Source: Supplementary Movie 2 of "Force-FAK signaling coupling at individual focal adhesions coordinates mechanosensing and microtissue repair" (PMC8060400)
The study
The authors ask how force and focal adhesion kinase (FAK) signalling are related in fibroblasts, using micropillar arrays, magnetic beads and an in vitro 3D wound model. In the wound model, cells in a collagen I gel compact it into a microtissue held between flexible PDMS cantilevers. About 24 h after seeding, a full-thickness cut is made in the centre with a dissecting knife and the tissue is filmed.

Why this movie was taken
It shows one microtissue after wounding, made with FAK-null mouse embryonic fibroblasts expressing GFP-tagged FAK E1015A, a talin-binding mutant. Companion movies show wild-type FAK and FAK-null cells. Single panel, 25 frames. The green signal is probably GFP-FAK, but the movie's legend does not say. The cantilevers are at the four corners and the wound is the central gap. No clock or scale bar is visible; the frame interval is not stated for this movie (the cell-tracking experiments used 30 min intervals for 24 h).

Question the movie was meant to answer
How do the wound and the surrounding microtissue behave over time after cutting when the cells carry this FAK mutant?

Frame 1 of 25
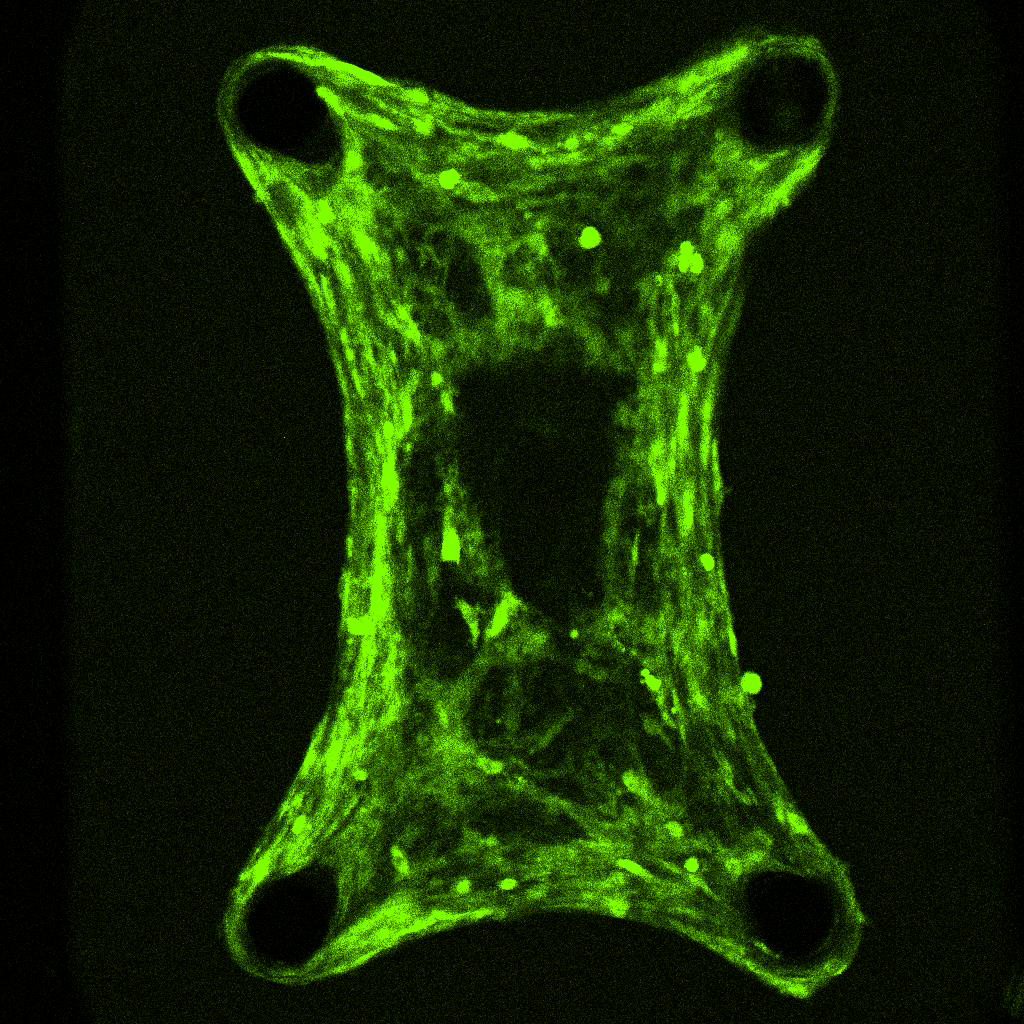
Fibroblasts have remodelled a collagen gel into a tensed sheet held by four flexible cantilevers, and the sheet now carries a fresh full-thickness cut. In such microtissues, actomyosin force passes through integrins, talin and other adhesion proteins to the collagen, compacting the gel and pulling against the posts. The inward-bowed free edges show that this contraction has already happened, and the elongated cells packed along the sides and around the posts fit tension running from post to post. FAK normally joins these adhesions, partly through talin, and signals to control adhesion turnover, migration and contractility. These cells lack their own FAK and carry E1015A, so the experiment asks whether a tissue whose FAK binds talin poorly can still close a gap. The signal, probably GFP-FAK, outlines cells and tissue here but does not resolve single adhesions.

The wound is open, broad at one end and tapering at the other, with no cells visibly bridging it. Its margin is ragged and sparsely populated, without a continuous aligned band like that on the outer edges, so the cells have probably not yet organised around it. Scattered bright, round cells may be unspread, dividing or dying. One frame cannot show whether the gap is retracting or closing.

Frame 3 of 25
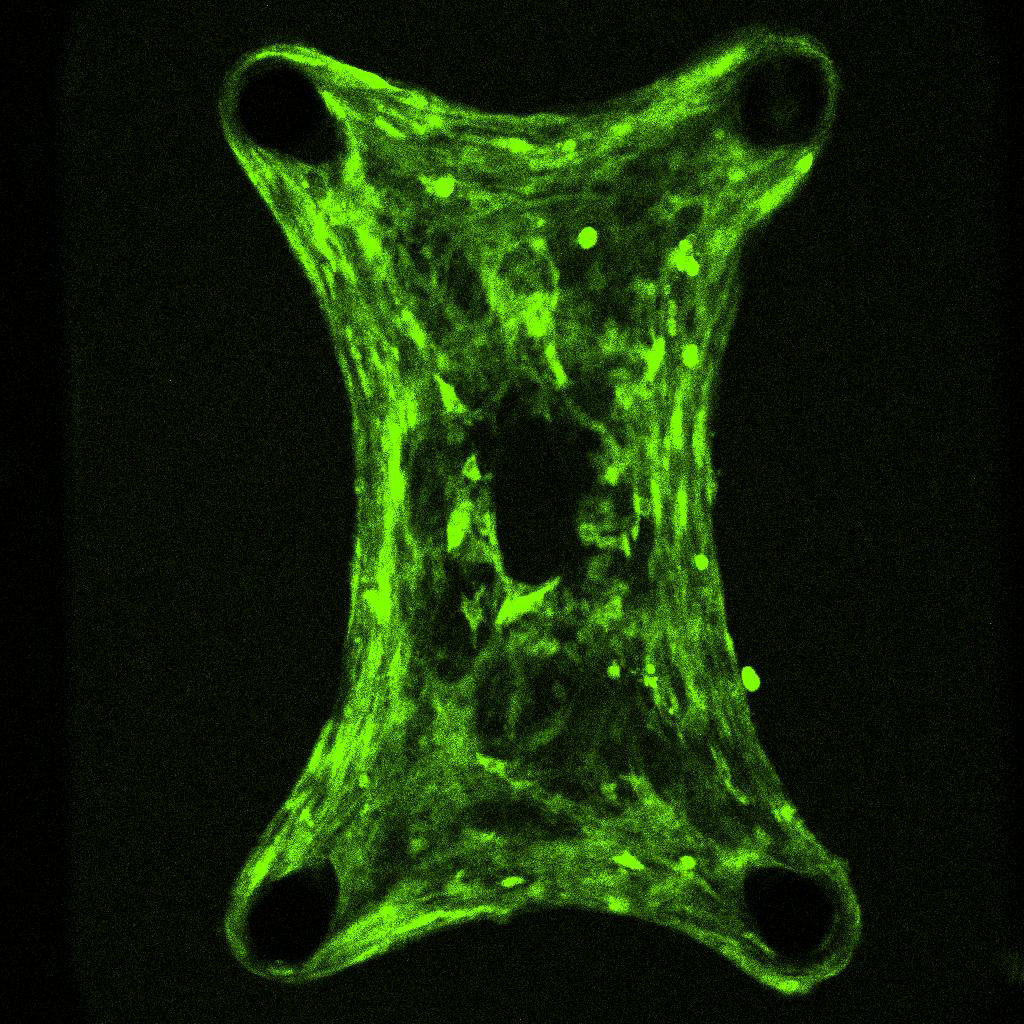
The microtissue is closing its wound rather than retracting: across both steps the gap shrinks to roughly half its area or less and changes from a ragged wedge to a smaller oval. Margin cells are becoming active. One bright fibroblast at the narrow end swings round and stretches along the edge, where the margin becomes a smooth curve, while others at the opposite end send thin processes along or toward the gap.

This fits cells gripping the cut edge and shortening it with actomyosin tension. In other fibroblast microtissues, closure combines such contraction with migration along the edge and deposition of new matrix; these frames cannot separate the three. The posts barely move and the waist narrows only slightly, so most of the closure is local. On one flank, tissue thins between the advancing margin and the aligned side band, as if the margin is being drawn inward. E1015A therefore permits early closure, though whether it slows it needs the companion movies.

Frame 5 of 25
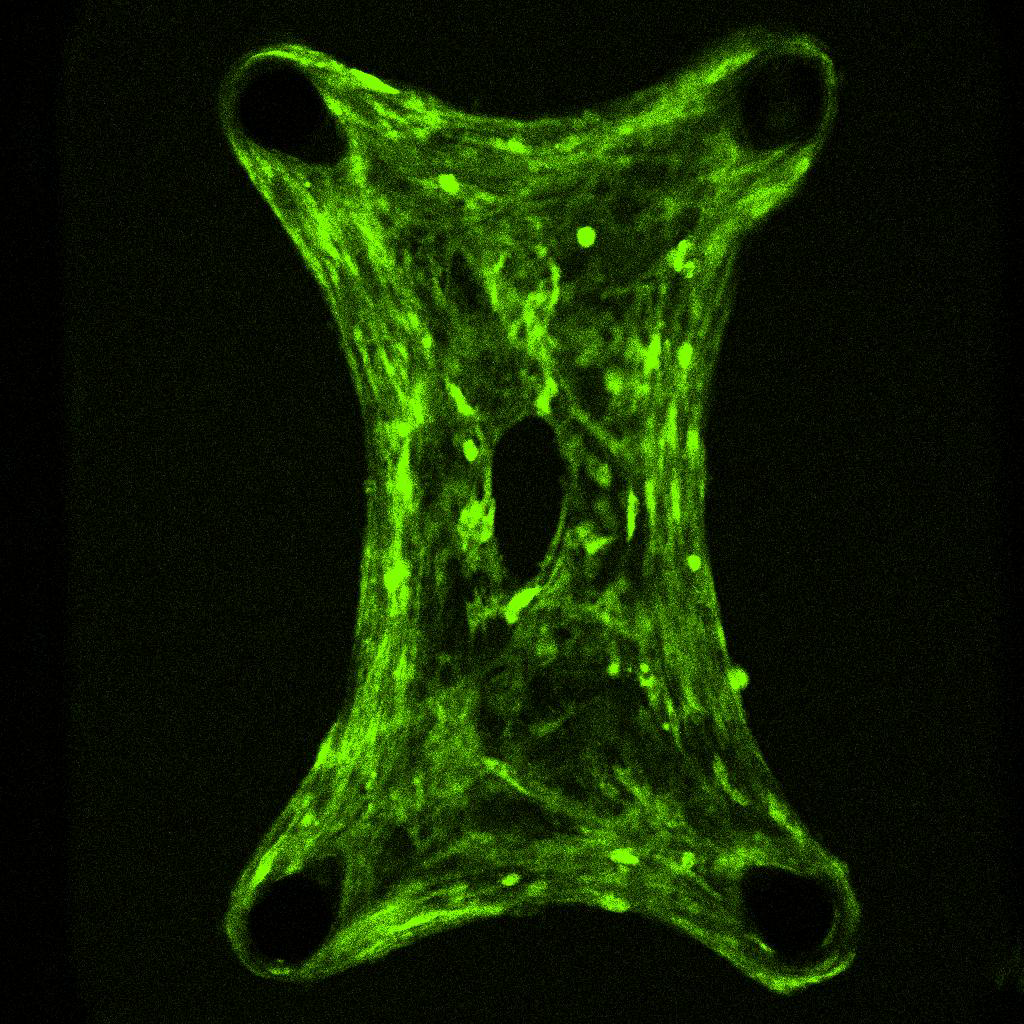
The fibroblasts have built a smooth, tensed rim around the wound. The ragged margin becomes an even oval, and fine parallel strands appear along one side of its lower end, then extend up that flank. These are probably elongated cells and aligned matrix under circumferential tension, which would smooth the edge and pull it inward. Actin is not labelled, and in other fibroblast microtissues myosin at the wound edge was punctate rather than a continuous cable (PMC4799373), so a purse-string is not the favoured reading. Cells take up different positions: one at the upper end bends toward the margin and shortens against it, while another on the flank elongates, then rounds up.

Closure is slowing. The gap loses about a third of its area in the first step and about 15% in the second, when it narrows as a dim recess on one flank fills but no longer shortens. The tissue's waist narrows by 2–3% in each step while the posts hardly move, so contraction continues beyond the wound edge. The slowdown may mean rim tension is being balanced by outward pull from the side bands. It cannot yet be attributed to E1015A.

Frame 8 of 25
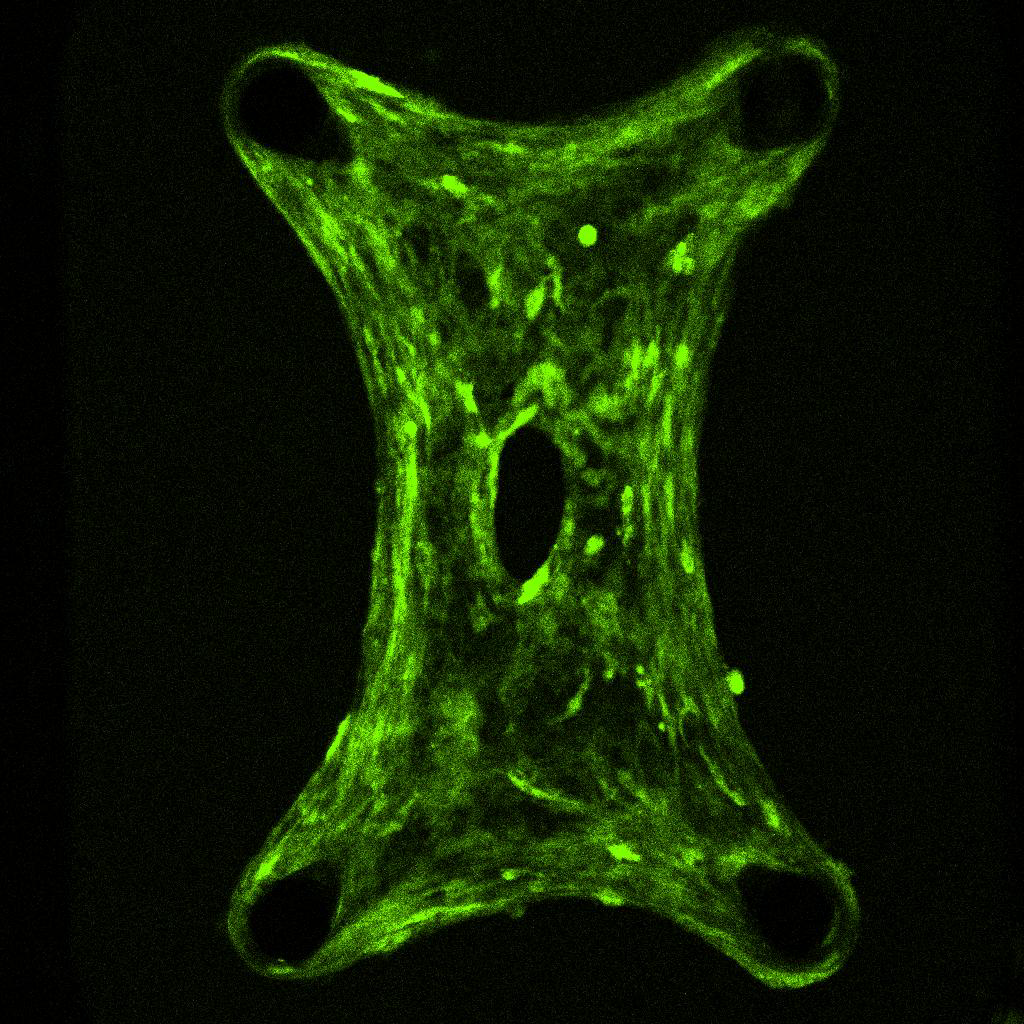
Fibroblasts are lining up around the wound, but closure has almost stalled. The gap keeps its width and shortens by about 8%, while several margin cells turn to lie along the edge. The cell at the upper end, which pointed away from the gap, swings round to lie along it and meets a compact flank cell. The lower-end cell slides round the tip onto the opposite margin, and the bright cluster on one flank spreads into a narrow band. Curved edges under tension often guide fibroblasts this way, so rim tension is a likely cue, though not measured here.

E1015A cells can therefore still move and reorient, but this recruitment has produced little net closure. The waist narrows by another 5–6% while the posts hardly move, so the sheet is still compacting and the contractile machinery is active. Compaction alone does not set closure: by the same frame number the wild-type FAK tissue has narrowed by a similar amount and its wound is nearly shut, whereas the FAK-null wound, like this one, is still about a quarter of its starting area. Weak talin binding may therefore limit what cells do at the rim rather than bulk contraction, but this compares one tissue of each kind and assumes equal frame intervals.

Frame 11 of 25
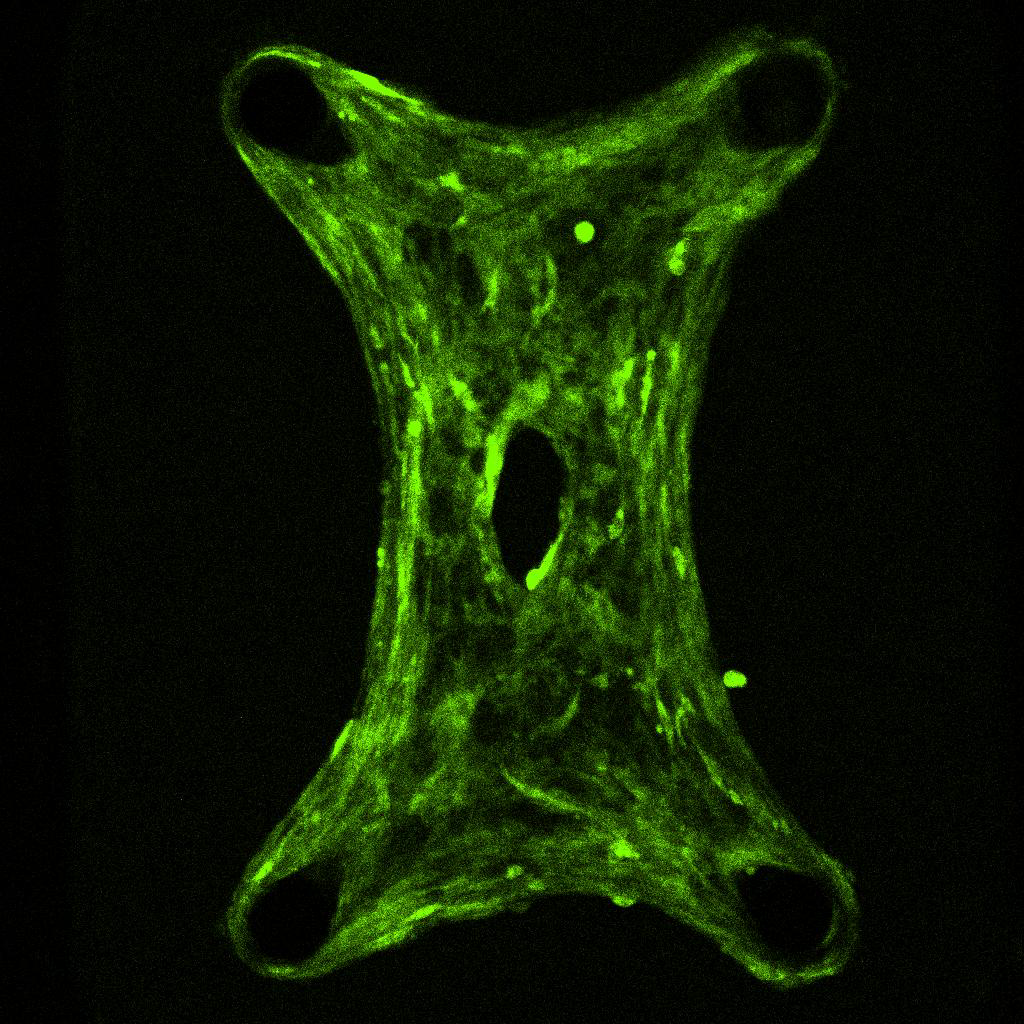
The fibroblasts keep crawling along the wound rim, but the gap stays open, shrinking only about as fast as the sheet around it: it narrows by about 6%, shortens by about 4% and loses about a tenth of its area. The bright cell at the upper end slides down onto the adjacent flank and stretches along it. The lower-end cell first rounds up at the tip, then sends a thin process up the opposite margin. Both follow the edge and neither extends across the gap, so E1015A cells can move along the curved rim without this closing it.

Beside the upper flank, a compact cell is replaced by two equal round bodies, which are no longer distinct one frame later. This is probably a division followed by respreading, though without a nuclear marker two rounded neighbours remain possible.

The waist narrows by about 4% while the posts stay almost still, shared between the gap and the tissue strips beside it. The gap is therefore mostly scaling down with the compacting tissue, with little extra closure at its rim. This fits rim tension being balanced by pull from the side bands, but does not rule out weak force transmission through the mutant's adhesions.

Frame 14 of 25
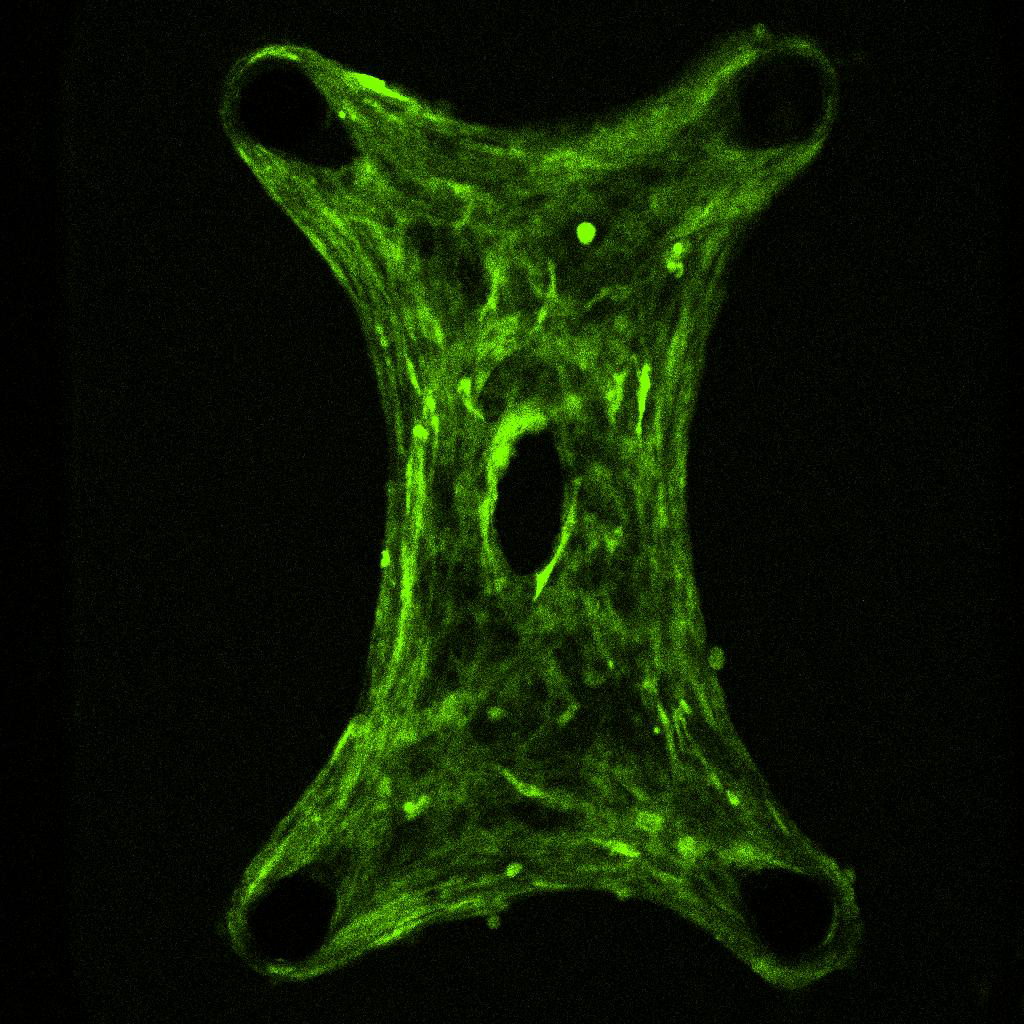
The rim fibroblasts are reshaping at both ends of the wound, but the opening itself hardly changes: it keeps its width, shortens by only about 3–5% and loses roughly 3% of its area. The lower-end cell loses its round body and stretches into a spindle along the margin. Its tail becomes anchored in tissue just beyond the tip, which blunts as the tissue there fills in. At the opposite end, bright cell material thickens into a cap around the curve, leaving a thinner strand down the flank. Cells with E1015A can therefore still spread and polarise, without yet producing appreciable closure.

Behind that cap, the tissue thins into a rounded, dim patch bounded by an arc, growing clearer over the last two steps. The rim is probably pulling away from the sheet behind it, or cells are leaving that patch for the margin. Residual signal means it is not clearly a second hole.

The waist narrows by about 3% and the posts hold still, so whole-tissue compaction continues, only slightly slower than before. The pause at the rim is therefore not a general loss of contraction; what holds the rim, and the mutant's part in it, remain unresolved.

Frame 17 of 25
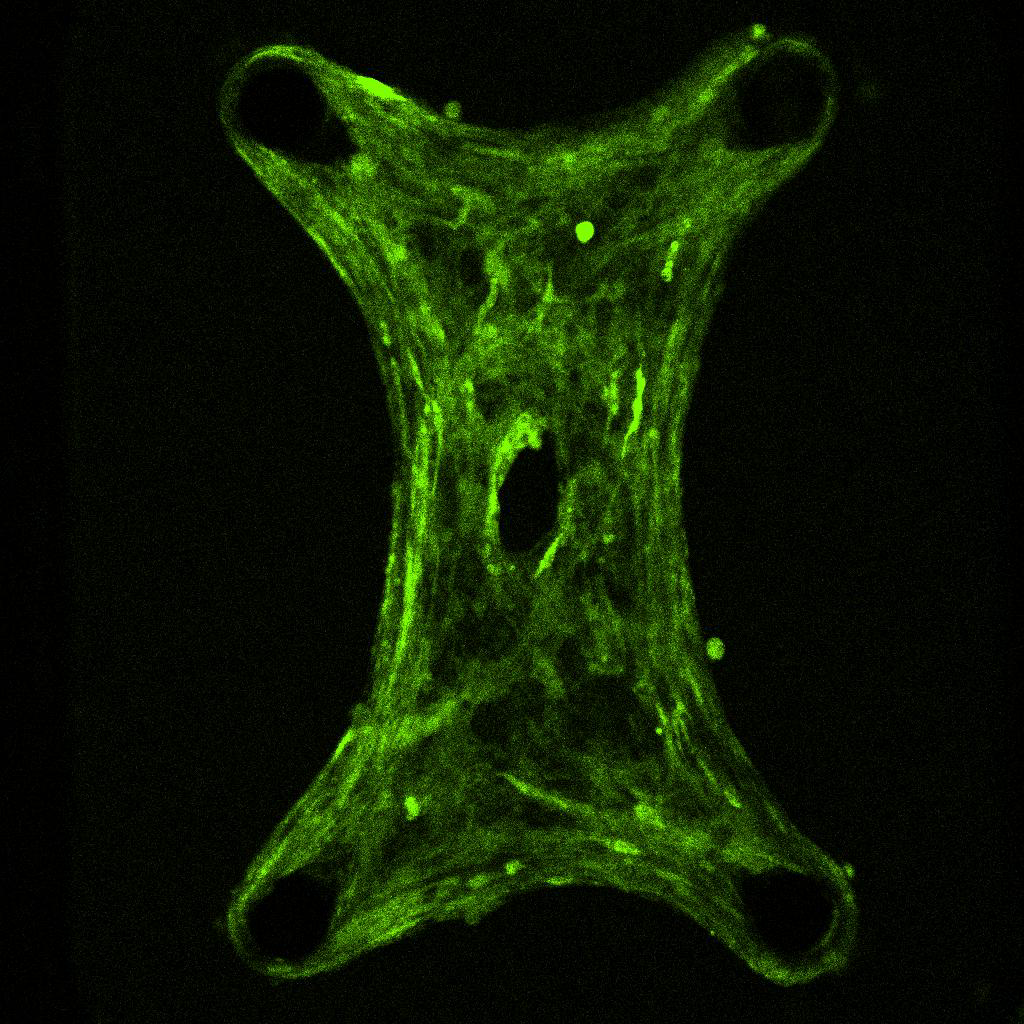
Wound closure has picked up again, now in both directions: the gap loses about a third of its area, almost all over the last two steps, as it shortens by over a fifth and narrows by about 12%. Most of the shortening is at the lower tip, where tissue fills in. There, the spindle cell shortens by about half, drawing its tail toward the wound. The fibroblast cap at the upper end turns ragged and pushes small lobes into the opening. This fits cells advancing and hauling in matrix at the ends, though retraction of a loosened tail would look similar.

The waist narrows by about 4% with the posts nearly still. The gap narrows about three times as much in proportion, so the flanks moving together with the sheet explain only part of it, and the rim is again closing locally. The dim patch behind the cap also largely fills in and loses its arc, which argues against a lasting detachment of the rim. E1015A cells can therefore resume closure after a long pause; whether the mutation caused that pause remains open.

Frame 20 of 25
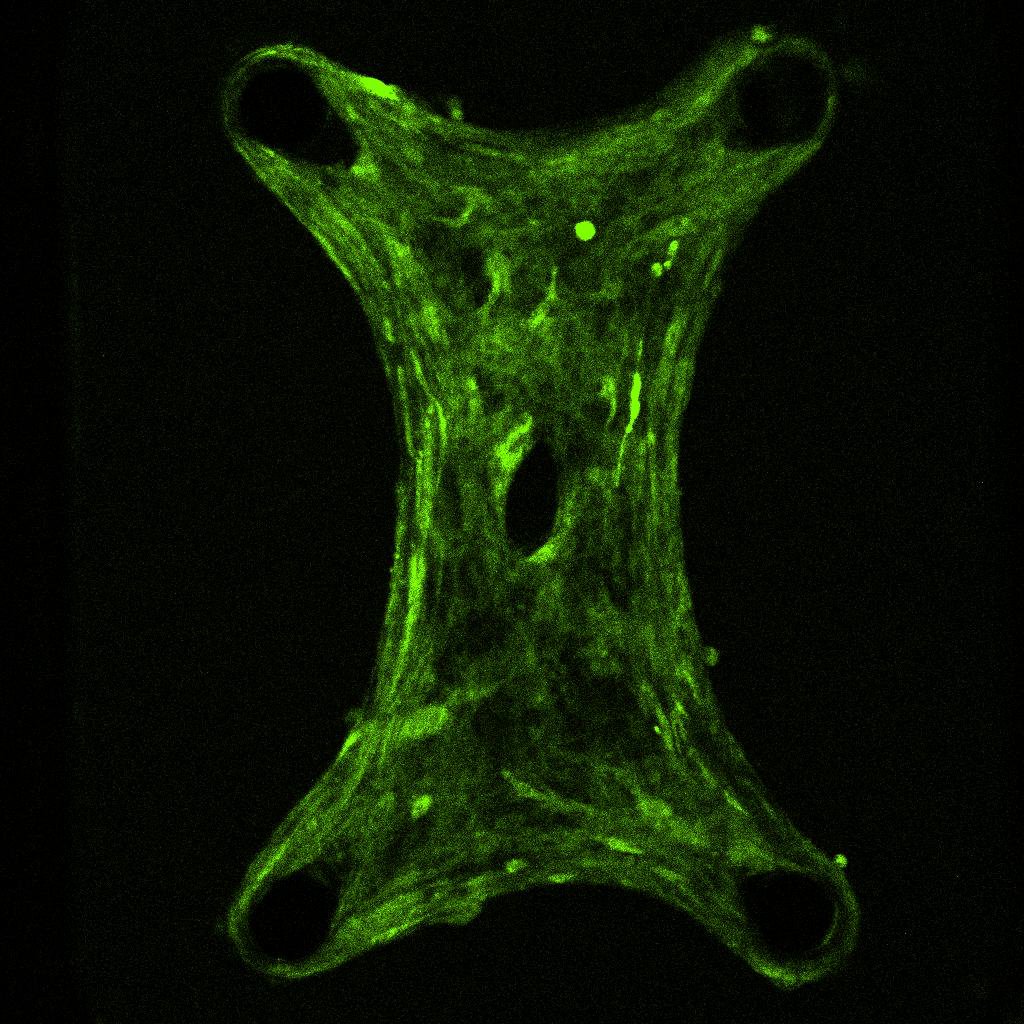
The wound is still closing, but more slowly and mostly from one flank: the gap narrows by roughly 10–15% in small, steady steps, while its length falls by only about 5%. The waist narrows by only 1–2% and the tissue strip beside the advancing flank does not visibly thin, so this margin is probably gaining tissue or drawing in locally, not just being carried inward by the whole sheet.

The rim cells reorganise without bridging the gap. The lower spindle cell bends around the tip, compacts and settles as a crescent, consistent with its earlier tail retraction being movement onto the margin. The upper cap withdraws along the flank into a compact body, leaving a smooth, dimmer edge; its lobes were therefore transient, weakening my earlier reading of them as advancing cells.

Away from the rim, a flank fibroblast extends thin processes from both ends parallel to the side band. E1015A cells can thus still elongate, probably along post-to-post tension, but this does not fill the wound.

